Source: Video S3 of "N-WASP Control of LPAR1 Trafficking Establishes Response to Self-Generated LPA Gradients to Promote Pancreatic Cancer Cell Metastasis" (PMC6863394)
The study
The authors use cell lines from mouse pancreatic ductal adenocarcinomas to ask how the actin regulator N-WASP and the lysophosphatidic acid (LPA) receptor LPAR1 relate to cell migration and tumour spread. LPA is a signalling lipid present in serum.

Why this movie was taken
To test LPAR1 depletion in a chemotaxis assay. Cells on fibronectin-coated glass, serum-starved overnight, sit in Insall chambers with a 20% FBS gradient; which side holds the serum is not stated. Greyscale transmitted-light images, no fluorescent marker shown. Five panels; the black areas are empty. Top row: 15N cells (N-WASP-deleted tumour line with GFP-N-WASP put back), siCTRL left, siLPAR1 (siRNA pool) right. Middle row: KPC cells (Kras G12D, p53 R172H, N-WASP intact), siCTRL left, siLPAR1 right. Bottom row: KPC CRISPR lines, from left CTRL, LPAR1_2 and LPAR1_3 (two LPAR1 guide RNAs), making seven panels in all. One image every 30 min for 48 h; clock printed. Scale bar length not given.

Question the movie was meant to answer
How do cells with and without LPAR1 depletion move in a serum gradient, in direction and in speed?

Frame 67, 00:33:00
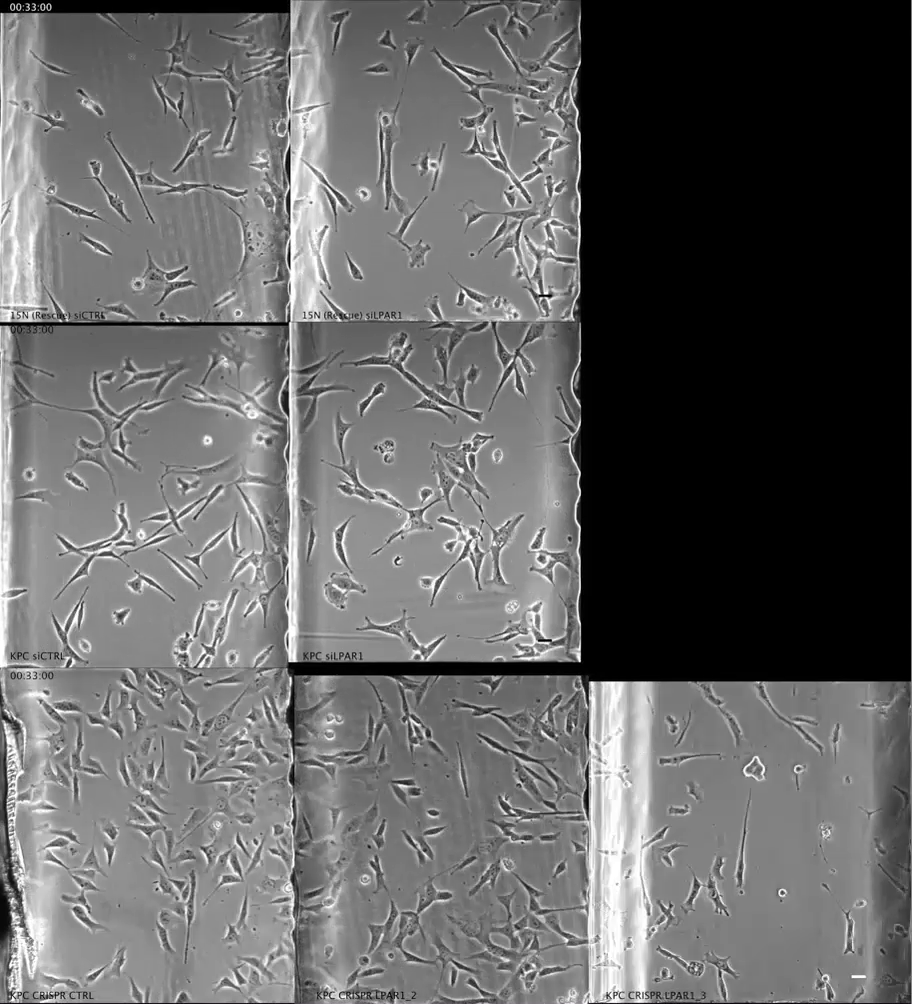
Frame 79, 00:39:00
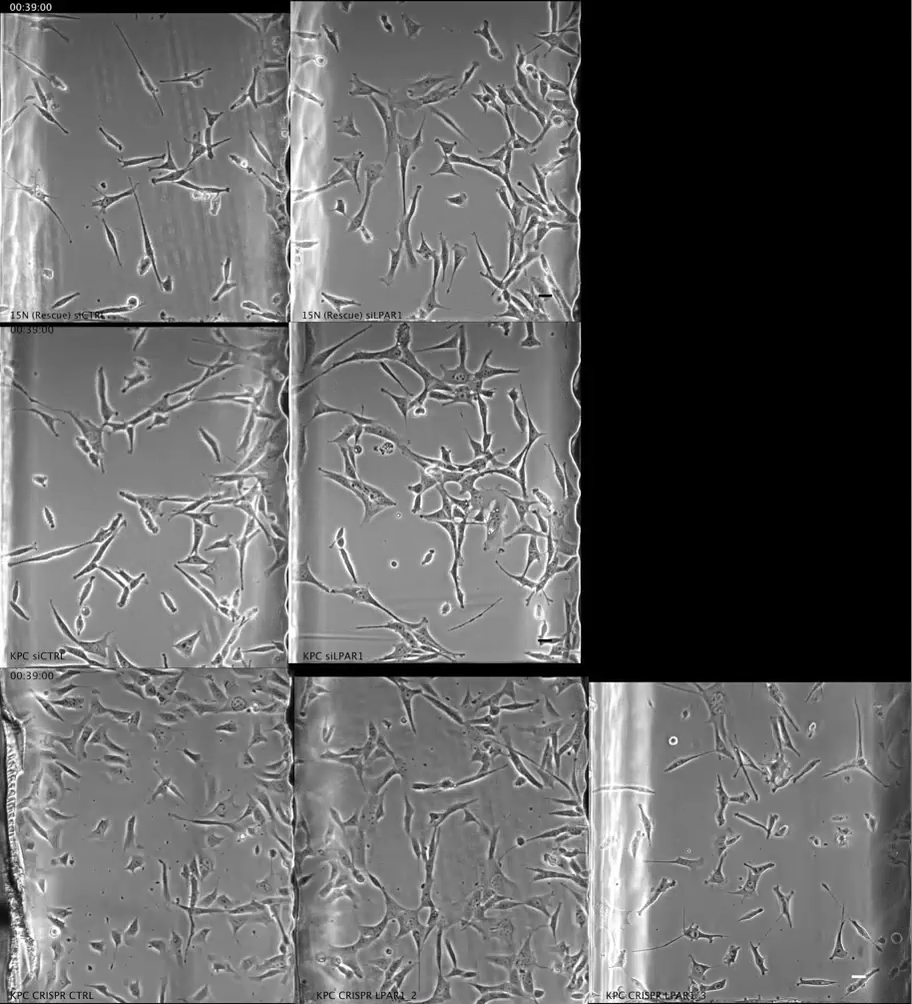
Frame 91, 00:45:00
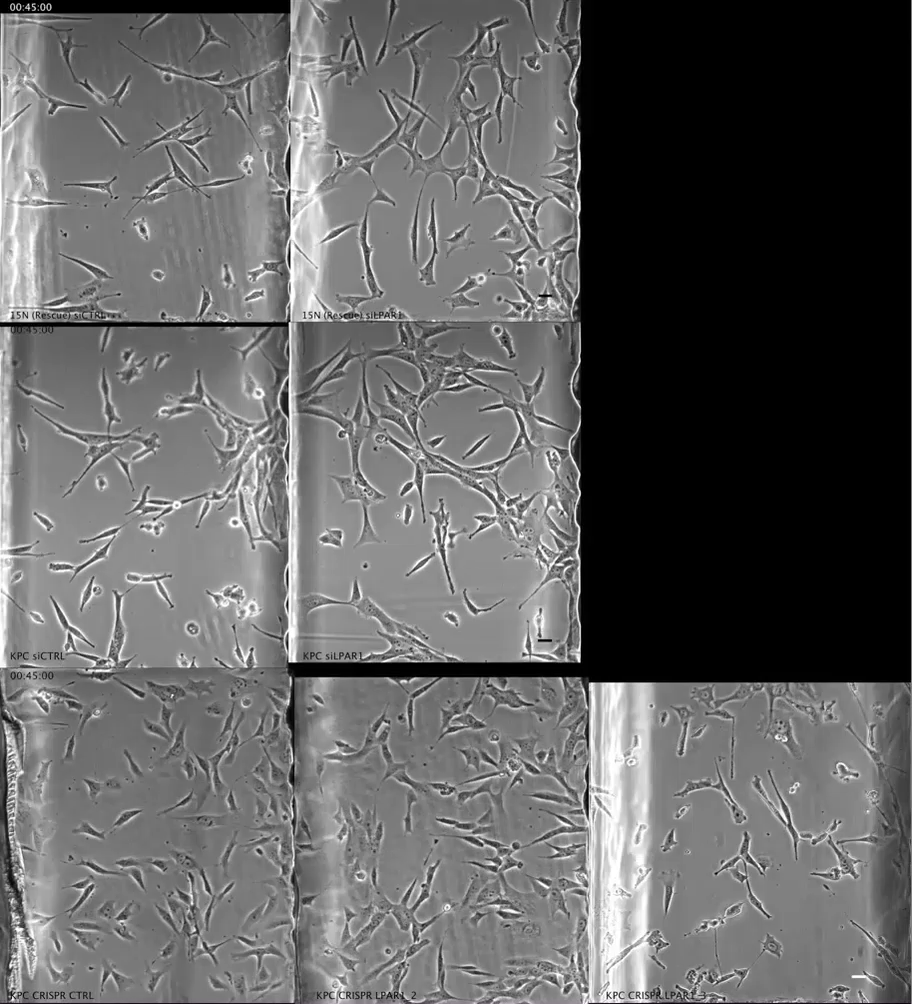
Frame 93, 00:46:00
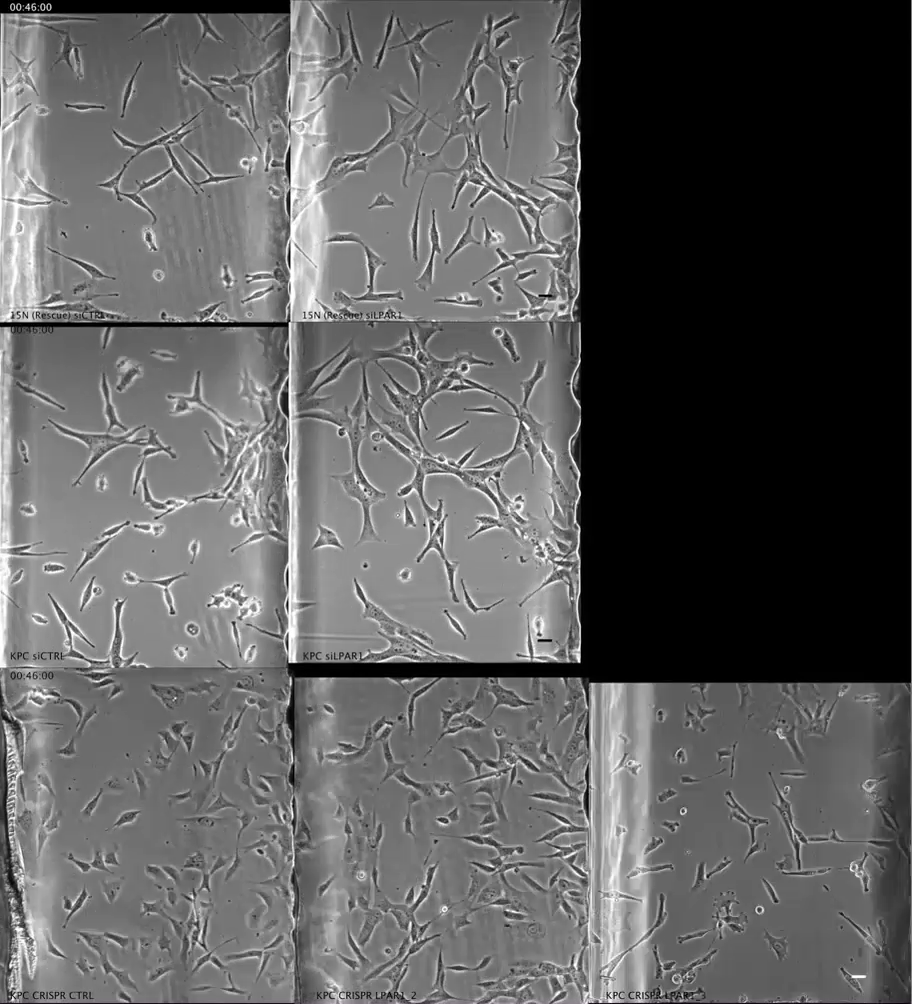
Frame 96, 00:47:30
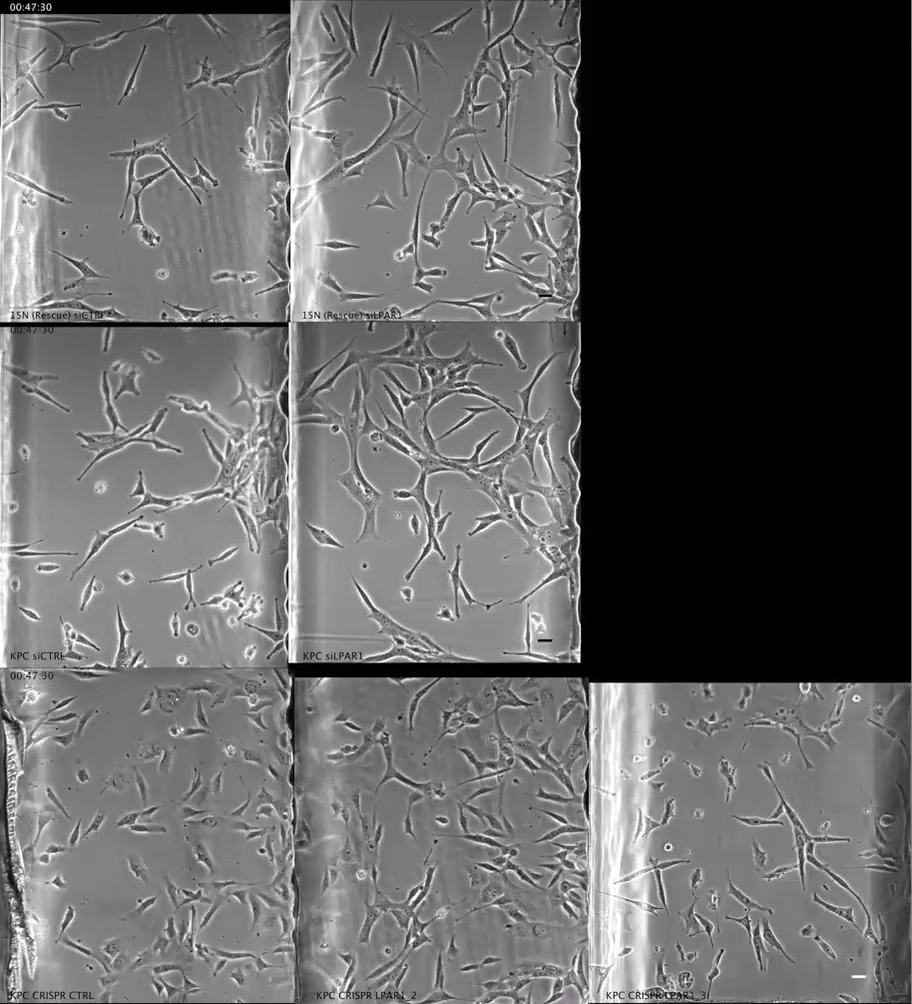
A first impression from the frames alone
Separate LPAR1-depleted mesenchymal cells assemble into a mesh, then cords and smooth-edged rings. The frames show mid-bridge cells joining into a branched mesh by 39 h. It condenses into a thick cord and a curved strand that nearly closes a ring by 46-48 h, and both persist to the end. Established knowledge: contractile, mutually adherent cells can form such networks, and LPA signalling can drive Rho contractility and affect cell contacts. Inference: less LPAR1 may favour lasting contacts or weaken dispersal, which would be a different effect from lost steering. Controls also link (KPC siCTRL bundle, 15N siCTRL arch), so density alone may explain it.

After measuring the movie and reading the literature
Pancreatic tumour cells link into cords and rings
Over two days on coated glass, mouse pancreatic cancer cells joined into cords and a nearly closed ring, but one film of cells with an untouched LPA receptor shows a fuller ring, so losing the receptor is not needed.

First, what is untested. These films cannot show contact lifetimes per cell, cadherins, tension or rescue, and there is one chamber per condition. Cause and mechanism are therefore open.

The event is real. In KPC siLPAR1, scattered spindle-shaped cells meet at 33-35 h, form a branched mesh by 38-40 h, then a thick cord; a curved strand nearly closes a ring at 46-47.5 h. The cord lasts to the end, while the ring is less clean in the last frame.

The link to lost LPAR1 is not supported. A ring appears in 1 of 4 depleted panels, 0 of 3 KI16425 panels and 1 of 10 panels with LPAR1 and N-WASP present. That one, KPC with vehicle in Video S2, is fuller and lasts from about 30 to 48 h; its cells are chemotactic in Figure S2f. Receptor-intact KPC siCTRL, S1 KPC and S1 35N also form cords. One intact chamber is enough to show that depletion is not required, but not to give a rate.

Across 20 panels, the largest connected fraction rises with covered area (r = 0.61-0.80 for three masks). Raw values favour depletion in both siRNA pairs (0.87 vs 0.65; 0.87 vs 0.42) and in LPAR1_2 (0.72 vs 0.54), but not LPAR1_3 (0.35). After correction for coverage, four depleted and ten intact panels are equal (-0.003, p = 0.98), with little power. At matched coverage KPC siLPAR1 is less joined than siCTRL; 15N and CRISPR pairs are mixed.

Several results go against a pure density account. KPC DMSO is far above the trend at low coverage; CRISPR CTRL is below it at high coverage. LPAR1_2 persists more over 4 h than its control (0.39 vs 0.13). Retention of poorly steering cells on the bridge fits the siRNA pairs (middle third 0.58 vs 0.40; 0.53 vs 0.33) but not the CRISPR lines (0.45 and 0.44 vs 0.48), and one pair differed at the start.

The paper reports tracks, cos theta, speed, mRNA and growth and has no match for networks or contacts. The nearest opened paper shows pancreatic cancer cell strings and networks in gels. What remains new is that mouse KPC-type cells do this on coated glass, which is a minor extension.

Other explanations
1. Less LPAR1 directly prolongs contacts or weakens dispersal (about 10%). For: raw connectivity is higher in both siRNA pairs (0.87 vs 0.65; 0.87 vs 0.42) and in LPAR1_2 vs CTRL (0.72 vs 0.54); LPAR1_2 persistence 0.39 vs 0.13; LPA loosens ovarian junctions and disperses A431 colonies. Against: LPAR1_3 is less connected than CTRL (0.35 vs 0.54); no coverage-corrected difference; KPC siLPAR1 is less connected than siCTRL at equal coverage; 0 of 3 KI16425 panels form a ring.
2. Chance crossings plus growth, with no active cord formation (about 7%). For: dependence on coverage. Against: progressive cord thickening and smooth curved edges; KPC DMSO far above the coverage trend.
3. Scratches or chamber edges guide the cords (about 3%). For: marks and bright edges in several panels. Against: the KPC siLPAR1 cord and KPC DMSO ring follow no visible mark.
4. Splice or drift: set aside, since assembly is continuous.

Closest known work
Nearest: PMC9779037 (opened). Human PANC-1 and, less so, MIA-PaCa-2 cells form strings and network-like clusters after two days between collagen layers, and form tubes in Matrigel. Same: pancreatic tumour cells self-assemble strings and networks. Differs: human cells, gel, growth factors and Notch. Left as new: mouse KPC-type lines doing so on fibronectin-coated glass, with one ring in each of two panels; a small remainder.
PMC6327038 (opened): endothelial networks form by force-driven matrix recruitment, and stiffer fibres favour monolayers. Differs: cell type and deformable matrix.
PMC3346998 (opened): LPA weakens E-cadherin junctions in ovarian cells and Ki16425 blocks this. Differs: epithelial, no networks.
PMC2938436 (opened): LPA disperses A431 colonies. Differs: epithelial colonies, no LPAR1 knockdown.
PMC5564606, PMC4047270 and PMC12420356 (not opened, search listing only): vasculogenic mimicry in pancreatic cancer cells.

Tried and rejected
The first mask merged halos and scratches; a tighter one was used, then three thresholds. A check failed on a library argument. Automatic hole detection caught the KPC DMSO ring, plain by eye, in only 6 frames (and flagged KPC siLPAR1 in more, 19 listed), so it failed its positive control and hole area is not used. I earlier said controls lose mid-bridge density by bundling at the right edge: right-third coverage inside the crop does not show this (KPC siCTRL 0.46 vs siLPAR1 0.52 late), though the crop omits the edge, so that part is withdrawn. I also earlier said persistence hardly differs; true of the siRNA pairs, not of LPAR1_2. Edge guidance and splicing were set aside.

